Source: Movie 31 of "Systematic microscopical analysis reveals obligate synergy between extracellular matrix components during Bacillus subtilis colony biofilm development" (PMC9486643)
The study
The authors film colony biofilms of B. subtilis NCIB 3610 and mutants lacking extracellular matrix components, growing on MSgg agar at 30 °C, and compare how the biomass grows and moves.

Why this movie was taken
It is one of a set, one strain per movie, filmed just inside the zone where single-layer cell chains expand. This strain lacks bslA, which encodes a hydrophobin-like protein that coats the colony. About 20% of the founding cells make GFP constitutively (bright) and 80% are unlabelled (dark), for contrast. Single panel, confocal, 10x objective, probably viewed from the biofilm-air interface. The colony's outward direction is left to right. The printed clock gives biofilm age, 12 h to 26 h 42 min; images are probably 18 min apart. Scale bar 100 µm.

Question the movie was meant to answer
Without BslA, how does the biomass behind the colony edge change over time, and does it move, and if so in which direction?

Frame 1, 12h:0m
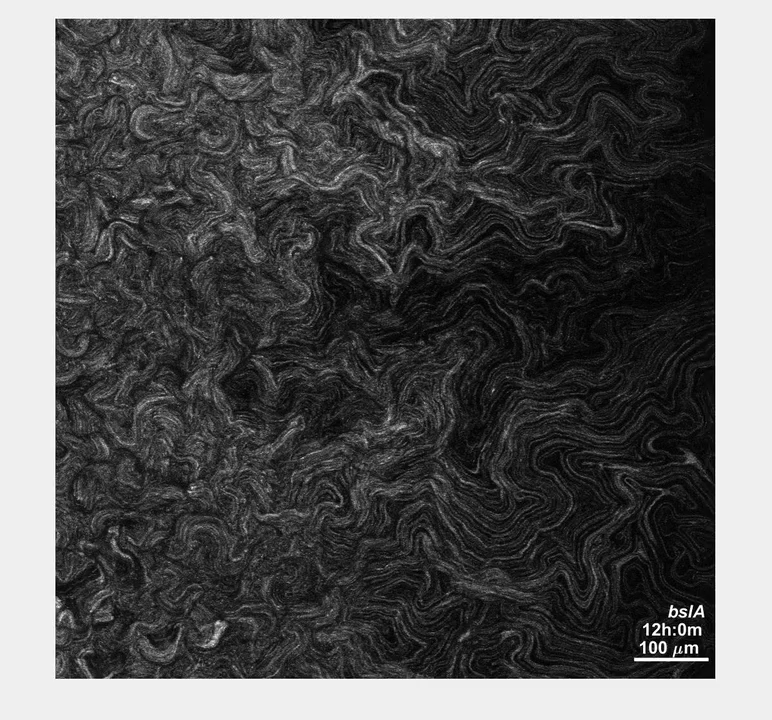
This young colony is built from chains of *Bacillus subtilis*, rods that stay joined end to end after dividing. Because every cell along a chain can elongate, a chain hemmed in by neighbours comes under compression and buckles, while at the free margin growth pushes chains outward. In the wild type, cells also secrete exopolysaccharide and TasA fibres, which hold the biomass together, and BslA, which assembles into an elastic, water-repellent film at the colony surface. This mutant has the first two but lacks BslA, so the movie tests whether biomass behind the edge still thickens, folds and moves without that coat. Daughters inherit constitutive GFP, so labelled lineages form bright threads among unlabelled ones; GFP here marks ancestry and biomass, not matrix expression.

At 12 h the chains are already crowded and buckled. Toward the colony edge, they run side by side in long, coherent folds, with single threads still traceable. Toward the interior, they are packed into short hairpins and whorls, as expected where growth has been confined longer. GFP signal is stronger there, probably because cells are stacked more deeply, though a tilted focal plane could contribute. One frame cannot show whether this biomass is moving.

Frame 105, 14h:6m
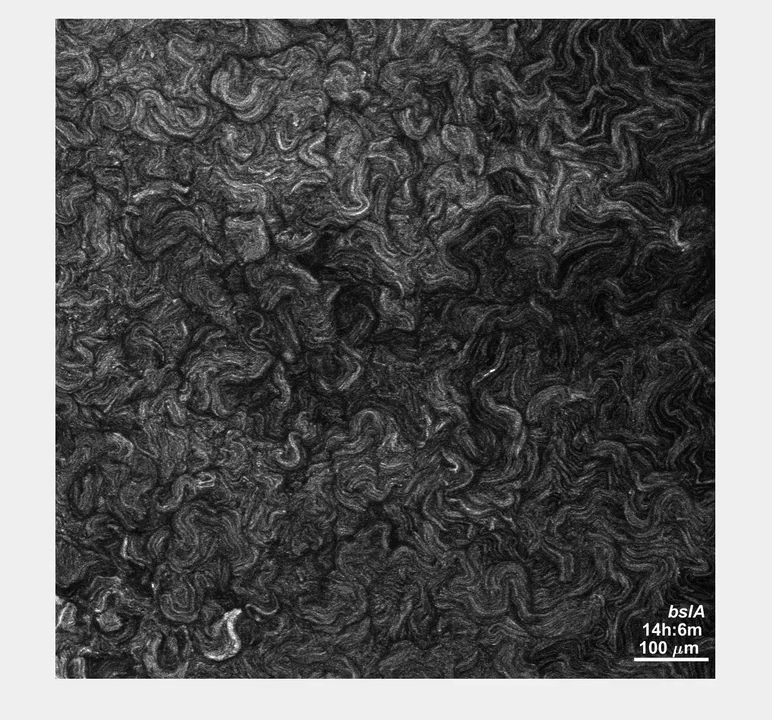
Growth continues throughout the biomass, and the mutant both moves outward and crumples. A bright fold tip near the colony edge travels roughly 80 µm outward, covering most of that distance in the first 36 minutes before slowing. A hooked bundle deep in the interior creeps only about 20 µm outward, and a V-shaped fold midway shifts mainly parallel to the edge. This uneven motion fits elongation adding up toward the margin, with local buckling diverting some of the push sideways.

As the edgeward chains slow, their long folds shorten into tight hairpins and curled bundles, so the interior's crowded texture spreads outward. Probably the advancing margin leaves this zone increasingly confined, and chains that cannot push forward buckle and ride over one another. Rising GFP signal edgeward and darker seams between thicker bundles suggest stacking into several layers, though a focus shift could contribute. Folding at this stage therefore does not require BslA; without a wild type here, its effect on speed remains open.

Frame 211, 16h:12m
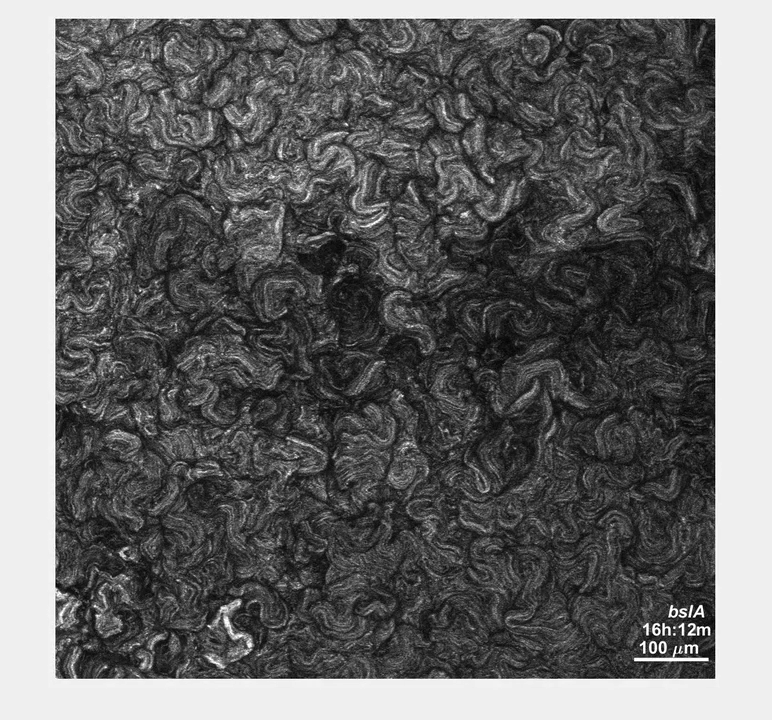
The outward flow is now splitting along the colony's radius: biomass toward the edge keeps moving out while the interior comes to a stop. Over these two hours the outer half of the zone shifts outward by about 15 µm, biomass midway by about 7 µm, and the innermost quarter by essentially nothing. A bright U-shaped fold midway and the stacked hook behind it advance about 20-25 µm, a blocky bundle farther inside about 12 µm as it widens, and the deep hooked bundle stays almost in place and crumples. This graded stretch is what growth between a stalled interior and a still-yielding edge would probably give.

Toward the colony edge, the last long, wavy chains are replaced by short hairpins and thick curled bundles. One hairpin forms by 15 h and its closed end then barely moves, so local folding can absorb the push. Continued elongation under confinement probably drives this buckling, with excess length going into curls and, presumably, upward stacking; rising GFP signal edgeward fits thickening, though reporter accumulation would look similar. A sparsely labelled region persists beside brighter biomass, suggesting little mixing, though differences in height or focus could also darken it. Matrix-producing cells can therefore fold tightly without BslA.

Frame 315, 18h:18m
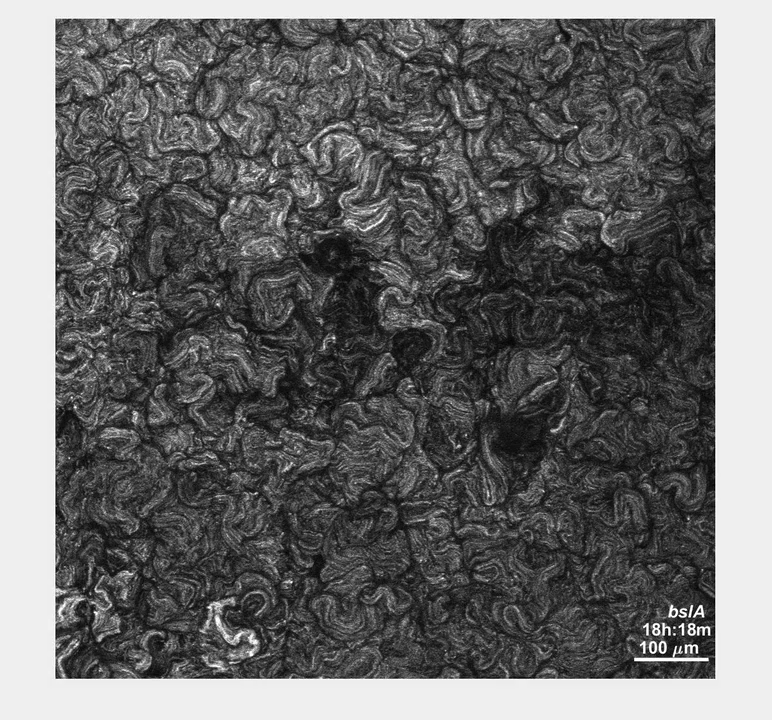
The mutant biomass is now pulling apart in direction: the interior has begun to creep back toward the colony centre while the edgeward side still moves out. Over two hours the outermost quarter of the zone shifts outward by about 15 µm, as far as in the two hours before, biomass midway hardly shifts, and nearly all of the innermost quarter shifts inward by about 5 µm. The deep hooked bundle's inner end recedes by about 12 µm. A drift of the whole field could change these absolute values but not the roughly 20 µm of separation between interior and edgeward biomass. Growth pressing both ways from the middle probably causes it, though drag from an interior that is settling or folding out of plane is also possible.

Folding continues within this stretch. Toward the edge, the closed end of the hairpin stays put while its bundle thickens and lengthens. The V-shaped fold closes up into a compact whorl, starting within the first hour, as a dark patch opens beside it. Nearby, a labelled bundle curls tighter around a round, poorly labelled domain. Neighbouring bundles are probably overriding one another, so that unlabelled lineages surface or labelled ones sink below the focal plane; local GFP loss or cell death is possible but not testable here. Labelled and sparsely labelled regions still do not mix.

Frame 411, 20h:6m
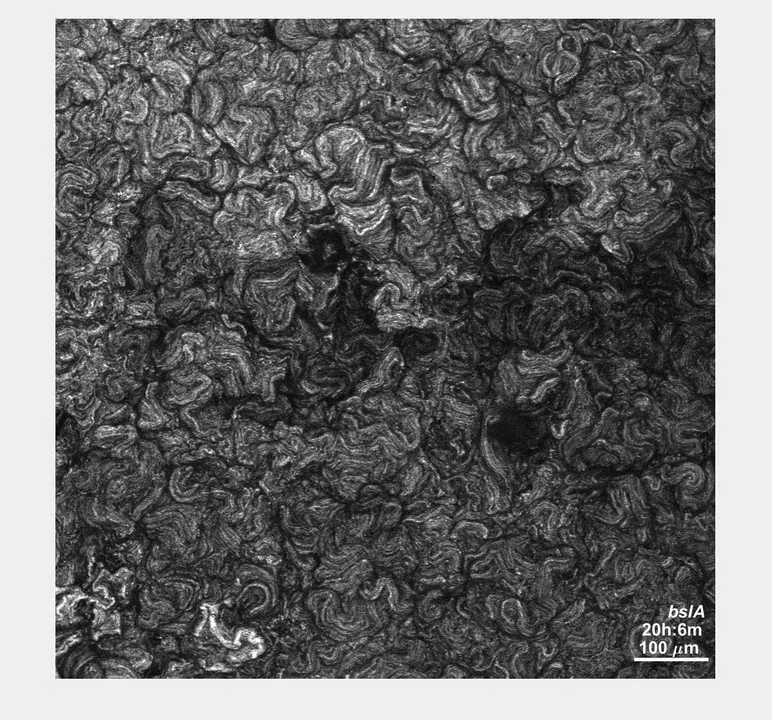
The outward push is running out at the edgeward side while the interior keeps creeping inward, so the mutant biomass is slowing but is not locked. Over this interval the outermost quarter of the zone gains only about 4 µm, biomass midway drifts inward by about 3 µm, and the innermost quarter by nearly 5 µm. The large stacked fold midway stays in place, and the deep hook recedes by about 6 µm, in step with its surroundings. Much of the remaining growth shows up as tighter folding within patches.

The biggest local change is in the labelled bundle that curled around a poorly labelled domain. Its long arm thins and fades mostly between about 19 h and 19 h 48 min, leaving a compact, pleated stack while the dark domain flattens. The arm was probably overridden by neighbours or pushed below the focal plane, since surrounding bundles keep their arrangement. Toward the colony edge, a hairpin winds into a tight spiral with little travel, as expected if its chains elongate under confinement.

Two dark patches persist and become more sharply bounded. They could be unlabelled lineages or depressions outside the focal plane; GFP alone cannot separate these. Their stable borders again argue against mixing, even without BslA.

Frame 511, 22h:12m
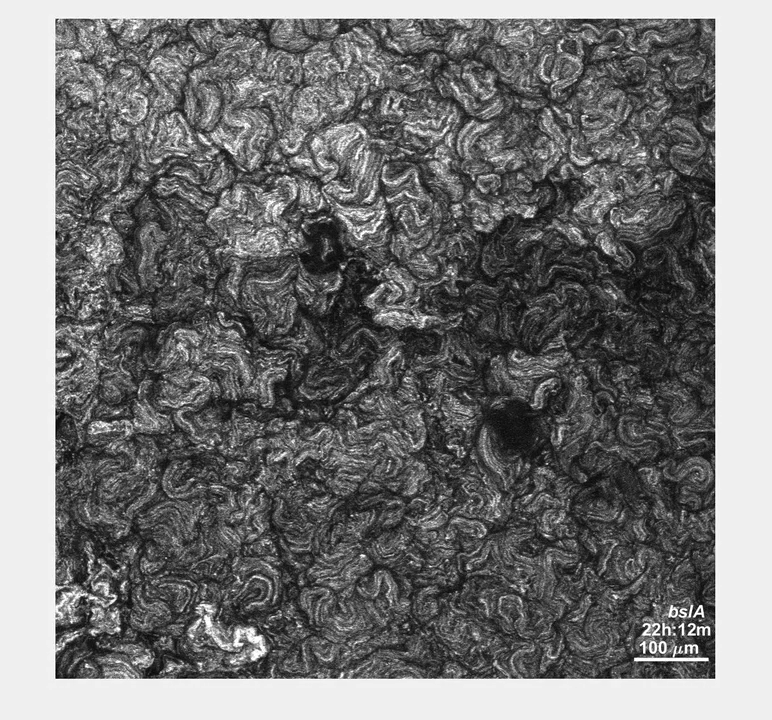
Outward movement has ended, and what motion remains is a slow inward creep of the interior. The innermost quarter of the zone shifts toward the colony centre by about 5 µm in two hours, nearly all of it in the same direction; biomass midway follows by about 3 µm and the edgeward side stays within about 1 µm of its place. The large folds keep their arrangement throughout, so the biomass creeps as a connected sheet. Part of the common motion could be drift, but the interior still separates from the edgeward side by about 4 µm.

Local change is concentrated around the unlabelled patches. In the inner one, a small labelled island stretches into a short strand by about 21 h as the patch lengthens, while the pleated bundle beside it leans over the dark strip and the domain beneath that bundle flattens further. Toward the colony edge, labelled folds above the second patch compress and curl against its rim without filling it. Neighbouring chains are probably squeezing these borders; whether the patches are unlabelled lineages or depressions remains unresolved.

Labelled threads stay continuous within individual folds, so entanglement and the remaining matrix probably hold neighbours together without BslA. Slightly brighter interior GFP could reflect thickening, reporter accumulation or focus.

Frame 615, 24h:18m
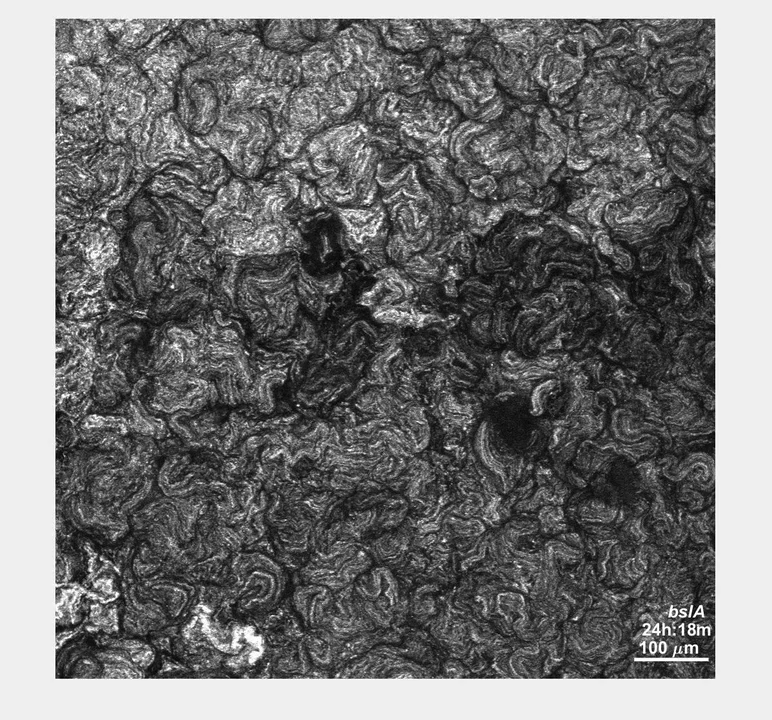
The interior of the mutant biomass keeps creeping toward the colony centre, again by about 5 µm in two hours, while the edgeward side lags at about 1-2 µm. The step from frame to frame is too small to see, but almost the whole innermost quarter moves the same way, so this is collective motion rather than jostling of single folds. The deep hook recedes by about 4 µm and also broadens, while the large stacked fold and the edgeward spiral hardly move. The inner dark patch and its labelled strand lengthen only slightly, so the squeezing seen there earlier has slowed.

The clearest local event is nearer the edge: a third smooth, poorly labelled patch, roughly 50 µm across, replaces faint labelled threads by about 23 h and then persists. An unlabelled bundle may have been pushed up over labelled neighbours, or the surface may have sunk below the focal plane. Beside the older edgeward patch, a labelled hook curls slightly tighter.

Deep in the interior, chains within some folds look more granular and less distinct, possibly from multilayer overlap or ageing cells, though focus could contribute. Yet fold outlines survive: without BslA, the packed biomass still holds its architecture.

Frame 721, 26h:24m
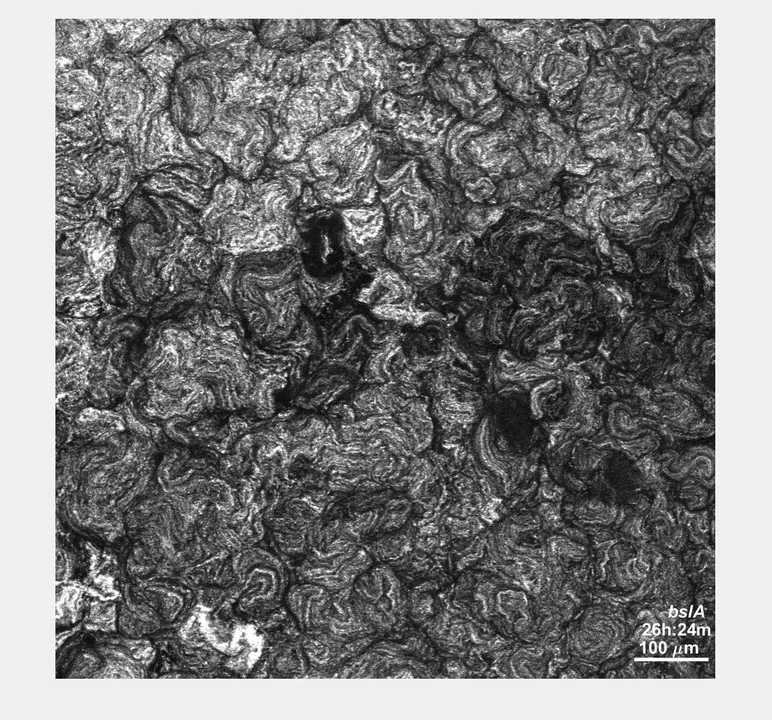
The interior still creeps inward at about 2 µm per hour, while the biomass midway and toward the edge is now almost still. The innermost quarter of the zone shifts another 4-5 µm toward the colony centre, and the deep hook goes with it; the large stacked fold and the edgeward spiral hold their places. Midway across the zone, a poorly labelled bundle looks more compressed and tightly creased between its neighbours, while the broad fold on its interior side appears slightly fuller. Slow residual growth is probably squeezing adjacent folds against each other, perhaps because nutrients are becoming limiting at depth.

All three dark patches persist. The newest keeps its place and looks somewhat larger, though its apparent size varies with focus. The labelled strand enclosed by the inner patch stands out more clearly but does not spread.

Threads in several interior folds are distinct again, so their earlier granularity was probably focus rather than ageing. Over the whole movie, early outward flow gave way first to outward and inward motion at opposite sides of the zone, then to a slow inward creep of the interior. BslA is not required for this crumpling, for the reversal or for stable architecture.

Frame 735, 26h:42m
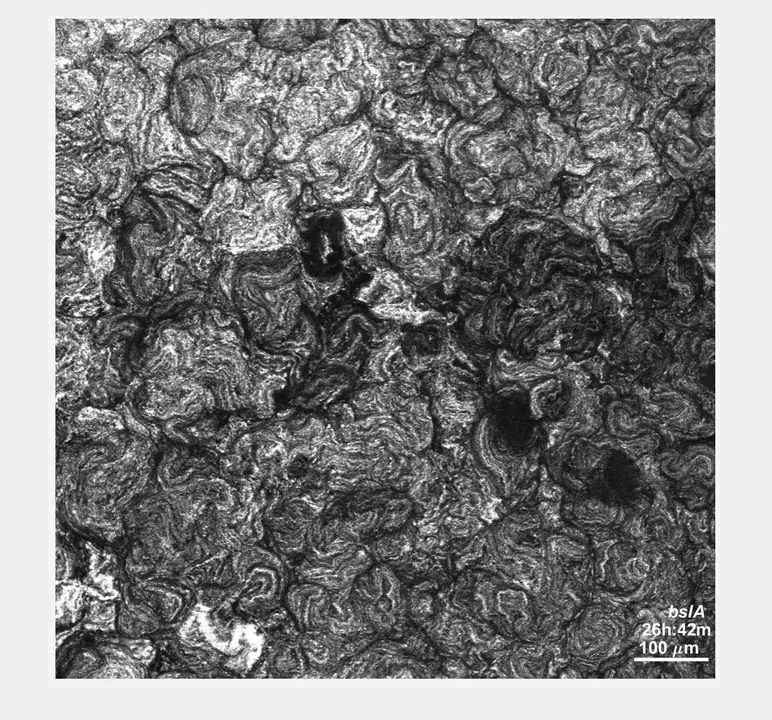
The mutant biomass does not visibly rearrange in this last 18 minutes. The labelled strand in the inner dark patch, the pleated bundle beside it, the deep bright hook and the edgeward spiral all keep their shapes and positions. The interior's inward creep, under 1 µm per interval, is too slow to tell from stage jitter in a single step. Chain threads look slightly crisper and the newest dark patch more sharply bounded, but this affects the whole field at once and is probably focus.

The movie's answer is therefore a sequence. Biomass behind the edge first moves outward everywhere; the interior stops at about 15 h and turns inward by about 16 h, while the edgeward side goes on moving out until about 20 h. Afterwards the interior alone creeps inward, by some 20-25 µm in all. Folding in place accompanies all of this. Confinement, entanglement and the remaining exopolysaccharide and TasA probably hold the folds together, so that the biomass moves as a sheet. BslA is not needed for the outward movement, the reversal or the folding, but whether it changes their speed or extent needs the wild-type movie.

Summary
*B. subtilis* cells elongate within chains that stay joined after division. Chains with room ahead push outward; chains hemmed in by neighbours buckle. At 12 h, long wavy chains lie toward the colony edge and short hairpins fill the interior. Until about 14 h the whole zone moves outward, unevenly: one edgeward fold tip travels about 80 µm, a deep interior bundle only about 20 µm. Then the motion splits. The interior stops at about 15 h and creeps inward from about 16 h at roughly 2-2.5 µm per hour, while the edgeward side still moves out by about 15 µm every two hours until 18 h and stops at about 20 h. By 16 h hairpins and curled bundles fill the field, and later growth probably continues as local curling, squeezing and overriding, which fades by 26 h 42 min. Poorly labelled patches appear and persist, the last by about 23 h. Rising GFP signal fits thickening, but it also rises in the other matrix mutants examined, so reporter accumulation could explain it. Confinement, entanglement and the remaining exopolysaccharide and TasA probably stabilise this architecture without BslA.

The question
Without BslA, the biomass behind the edge moves outward first, and then its interior part reverses and creeps inward, by about 20-25 µm between 16 h and the end. Frames from 12 h to 14 h 6 min show the outward displacement, those from 16 h 12 min to 20 h 6 min opposite motion at the two sides of the zone, and later ones the interior's creep with a nearly still edgeward side. The separation of interior from edgeward biomass, about 20 µm from 16 h 12 min to 18 h 18 min and about 4 µm per two hours after 20 h, cannot come from stage drift; the exact inward speed could be altered by it. Another movie of this mutant, probably the agar-side view, shows a stronger outward-then-inward reversal. How the biomass changes is answered only partly: chains visibly become compact folded bundles, but a single plane cannot measure thickness or exclude vertical movement. Without the wild type, BslA's own contribution cannot be judged.

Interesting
First, interior and edgeward biomass move in opposite directions for about four hours. I am confident of the separation, less of its cause: growth may press both ways once the edge resists, or an interior that folds out of plane may draw its neighbours in. Side-view imaging with beads in the agar as a fixed reference would separate these.

Second, the smooth, poorly labelled patches keep sharp borders for hours. They could be unlabelled lineages, depressions, or sites of death or lost GFP. Their persistence is clear, their identity uncertain; labelling the other 80% with a second fluorescent protein, plus a death stain and surface profiling, would separate these. In chaining *B. subtilis* colonies, buckled regions become multilayered and dark bands divide domains (PMC6533293), so height differences are plausible.

Third, the deep hook stays much brighter than its neighbours and roughly doubles its area after 16 h while keeping an abrupt border. A nearly pure labelled clone that grows but stays held by entanglement and matrix would explain this; I am moderately confident. Two-colour lineage tracking in *bslA*, *eps* and *tasA* mutants would show what limits mixing, and z-stacks would exclude height differences.

